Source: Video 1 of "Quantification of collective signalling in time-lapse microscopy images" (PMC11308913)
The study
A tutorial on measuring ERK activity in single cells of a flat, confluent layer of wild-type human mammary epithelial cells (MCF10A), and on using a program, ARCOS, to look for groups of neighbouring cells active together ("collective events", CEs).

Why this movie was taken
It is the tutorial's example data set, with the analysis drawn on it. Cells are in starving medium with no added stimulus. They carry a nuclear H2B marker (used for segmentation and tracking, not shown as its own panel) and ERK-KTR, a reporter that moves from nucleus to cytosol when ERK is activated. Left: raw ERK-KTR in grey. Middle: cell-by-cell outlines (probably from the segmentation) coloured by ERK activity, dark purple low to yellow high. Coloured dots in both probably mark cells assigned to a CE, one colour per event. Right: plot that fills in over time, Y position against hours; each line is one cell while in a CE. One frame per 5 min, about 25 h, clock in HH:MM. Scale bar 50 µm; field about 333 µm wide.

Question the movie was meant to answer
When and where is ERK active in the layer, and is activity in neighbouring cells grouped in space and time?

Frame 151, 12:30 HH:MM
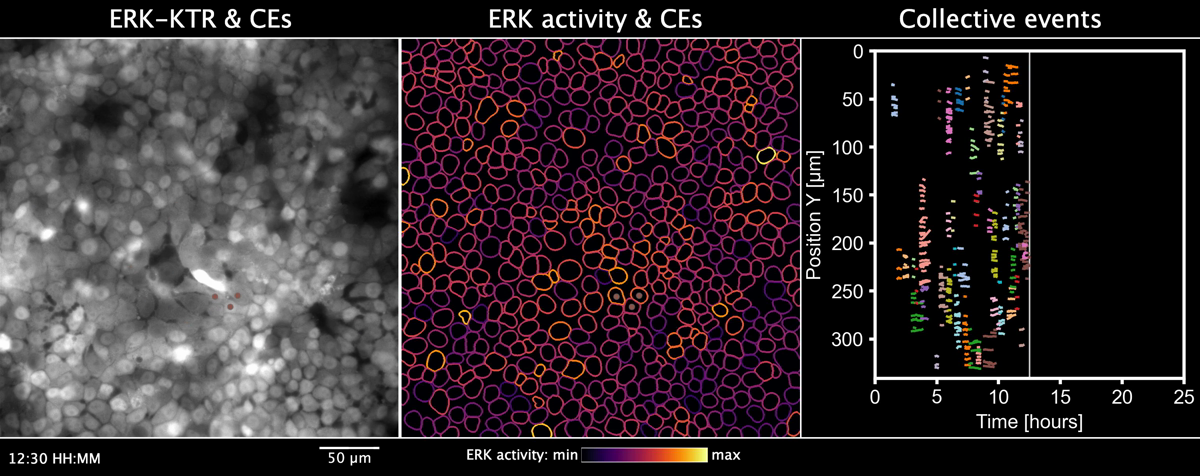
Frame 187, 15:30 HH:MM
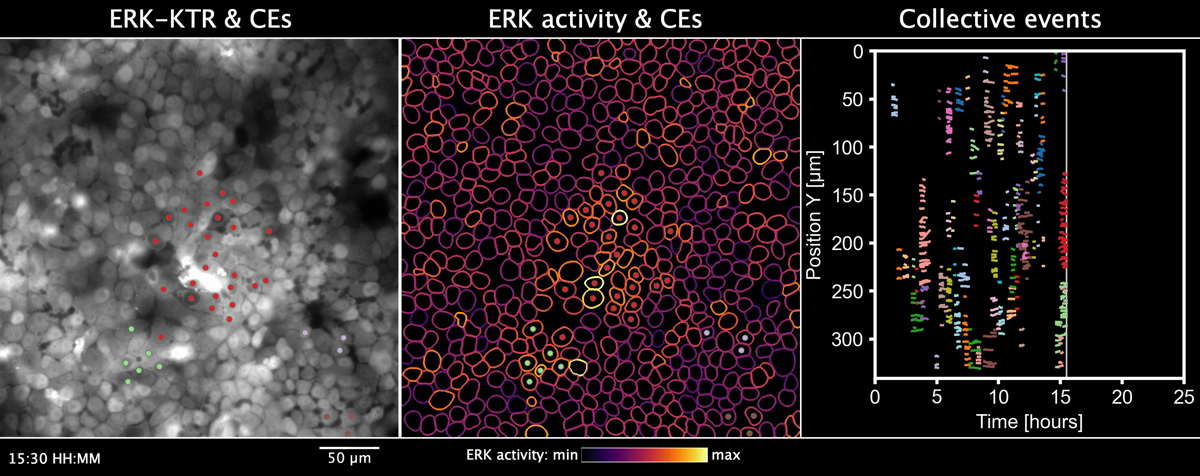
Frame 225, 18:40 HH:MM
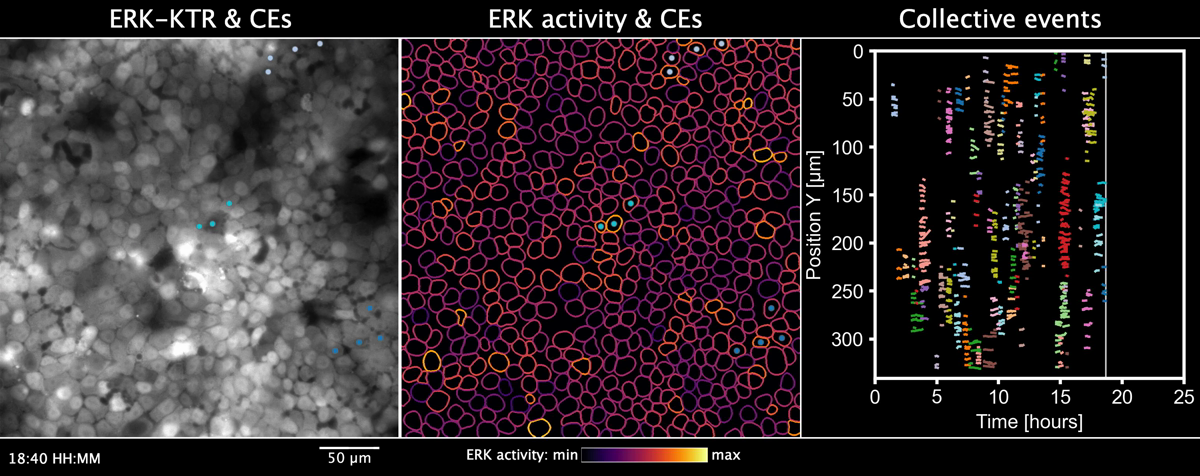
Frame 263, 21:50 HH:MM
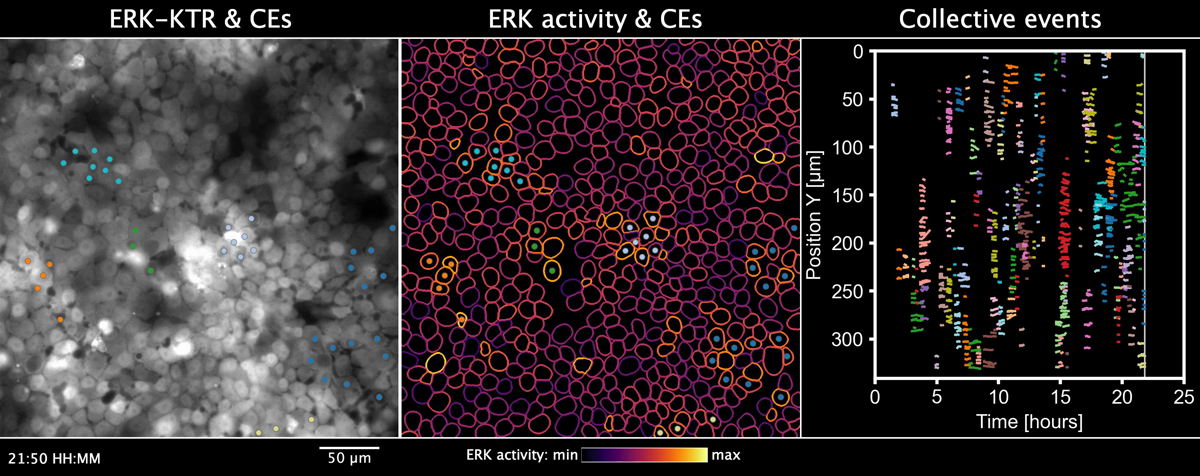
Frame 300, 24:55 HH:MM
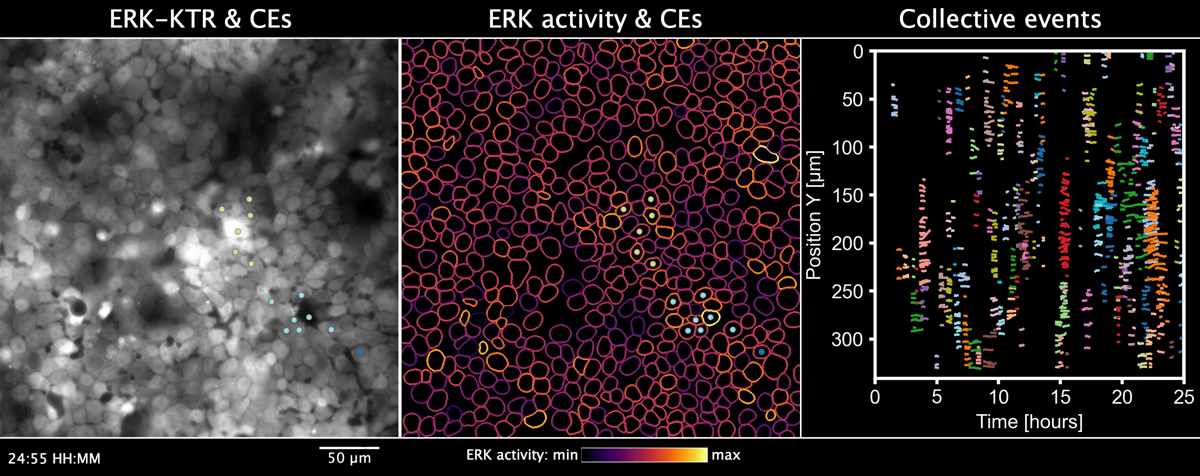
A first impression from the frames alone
Two long-lived dark spaces disappear shortly before or as a collective event fires at the same place. In the sampled frames the upper-left dark space persists until 21:20 and is no longer evident at 21:50, when a group of marked cells occupies that spot. The right-hand dark space is present at 20:35 and not evident at 21:20. Seven cells fire around a bright spot close to it at 21:50. Both spaces lasted about four hours. The notes tie events to dying cells, but closing a gap or losing a weakly expressing cell could be a separate mechanical or wound-like trigger. ERK activation at closing wounds is known in other epithelia. With two cases, coincidence is possible, and a bright body moving over the dark space could hide it.

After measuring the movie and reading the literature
Gap closure does not clearly trigger signalling bursts
Of two dark spaces in a sheet of breast cells, one vanishes 25-30 minutes before a signalling burst centred on a nearby bright, probably dying, cell, and the other only partly closes after signalling has begun, so in neither case is closure shown to be the trigger.

The first reader saw two dark spaces apparently vanish shortly before, or as, neighbouring cells switched ERK on, and suggested that closing a gap might be a wound-like trigger. The test for true gaps came out against this, with low power, and cause could not be tested from this movie.

At full frame rate 1 of 2 spaces really disappears. The right-hand one, a sharp black oval about 5.5 hours old, vanishes between two frames, 21:15 and 21:20, as its neighbours meet. The upper-left one is a set of branching crevices that persists to the end; only a rounded lobe closes, at about 21:40-21:45, and partly reopens.

In neither case does closure lead promptly to a new event. At the upper-left, a nucleus beside the lobe loses reporter at 21:20 and the event is marked at 21:30, so ERK leads closure by 20-25 minutes. At the right, the event begins 25-30 minutes after the collapse, 5 µm from a bright body that then more than doubles in saturated area, and 24 µm from the lost space. A dying cell is the likely source, but there is no death marker, so this is inference.

I then counted every abrupt loss of a dark region. Of 21, 9 had an event within 33 µm and 15 minutes, against 3.0-3.5 expected (p 0.003-0.007), and this holds without the two target sites (8 of 19). At 27 µm it is 5 of 21 (p 0.03-0.07). That is against a pure-chance reading and I report it as such. However, it is carried by shallow losses: 6 of 13, mostly dim cells, a covering bright body or a rounding bright cell rather than gaps. Among 8 deep losses, 3 had an event within 33 µm (1.3-1.6 expected, p 0.13-0.20) and 1 within 27 µm (0.7 expected). In all three, marked cells were there before closure. The depth cut was made after looking, and eight cases cannot rule out a modest link.

A broader brightness-step search was rejected as circular, because the reporter's own movement makes such steps.

None of the paper's six figures, nor the text read, reports such spaces. The nearest known result that I opened has ERK waves from dying cells followed by movement towards them (PMC9499537). What remains is one case of ERK before partial closure without a visible dying cell. The deposited H2B stack, then a membrane label with z-stacks and small ablations, would settle it.

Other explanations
1. ERK activity comes first and neighbours then move or spread into the space (about 18%). For: ERK leads at the upper-left; marked cells precede closure in 3 of 3 nearby deep cases; ERK-wave-guided movement towards dying cells is known (PMC9499537). Against: only 3 of 8 deep closures, no more than chance allows (p 0.085-0.17 for events before closure at 33 µm); the right space closes with no event in the preceding 30 min at 32 px.
2. Closure triggers ERK, the reader's idea (about 7%). For: events after closure in 3 of 8 deep cases at 33 µm (1.3-1.5 expected, p 0.11-0.17); at f119-120 a dim region brightens and an event is marked at f121. Against: in 2 of those 3 the event had already begun, and the third is the right space with its bright body; the f119 region is shallow and its lower nucleus has already dimmed at f120.
3. Optical hiding by a bright body: excluded at the right space, where neighbours are seen to meet; it does explain one other hit, f158.
4. What the spaces are (extracellular gap, fluid pocket, weak cell): cannot tell from one plane; branched dark crevices look extracellular.
5. One dying cell causes both an event and local shape change (about 5%): possible for f260 at (380,226), where a bright cell rounds up as an event starts.

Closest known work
PMC11308913 (opened, source): apoptosis-triggered ERK waves in this data set; no mention of spaces closing.
PMC9499537 (opened by passages), nearest: in colon monolayers an extruded caspase-positive cell starts a radial ERK wave and cells in its path move towards it; it also discusses ERK, ROCK and gap closure. Same: ERK, then cells close in. Different: a dying cell as source, not a pre-existing dark space. Left over as new would be only the ERK-then-closure sequence at one spontaneous space without a visible dying cell (n = 1).
Not opened, abstracts only: PMC3226689 (EGFR/ERK in Drosophila wound repair), PMC4510701 (geometry of epithelial gap closure), PMC8548211 (EGFR ligands in ERK waves). Title and abstract search found no report of spontaneous small spaces triggering ERK events.

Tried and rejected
Whole-field brightness-step search: huge association with events, rejected as circular, because the reporter leaving the nucleus changes brightness and event dots cover pixels. A first combined script gave no output (probably time-out); a first colour-bar read-out sampled wrong rows and was replaced.
My first whole-movie null (random times over f80-290) gave weaker results: 5 of 21 vs 2.7, p 0.13 at 32 px; 9 vs 4.5, p 0.018 at 40 px. A null matched to nearby times gave p 0.03 and 0.003, so my first statement that the excess was merely weak was too confident for the full set; splitting by depth then showed it lies mainly in shallow losses. Marked cells per frame rise from 5.5 (first 50 frames) to 22.5 (last 50). Several radii and windows were tested and no correction was made. The visual sorting was by me, unblinded.

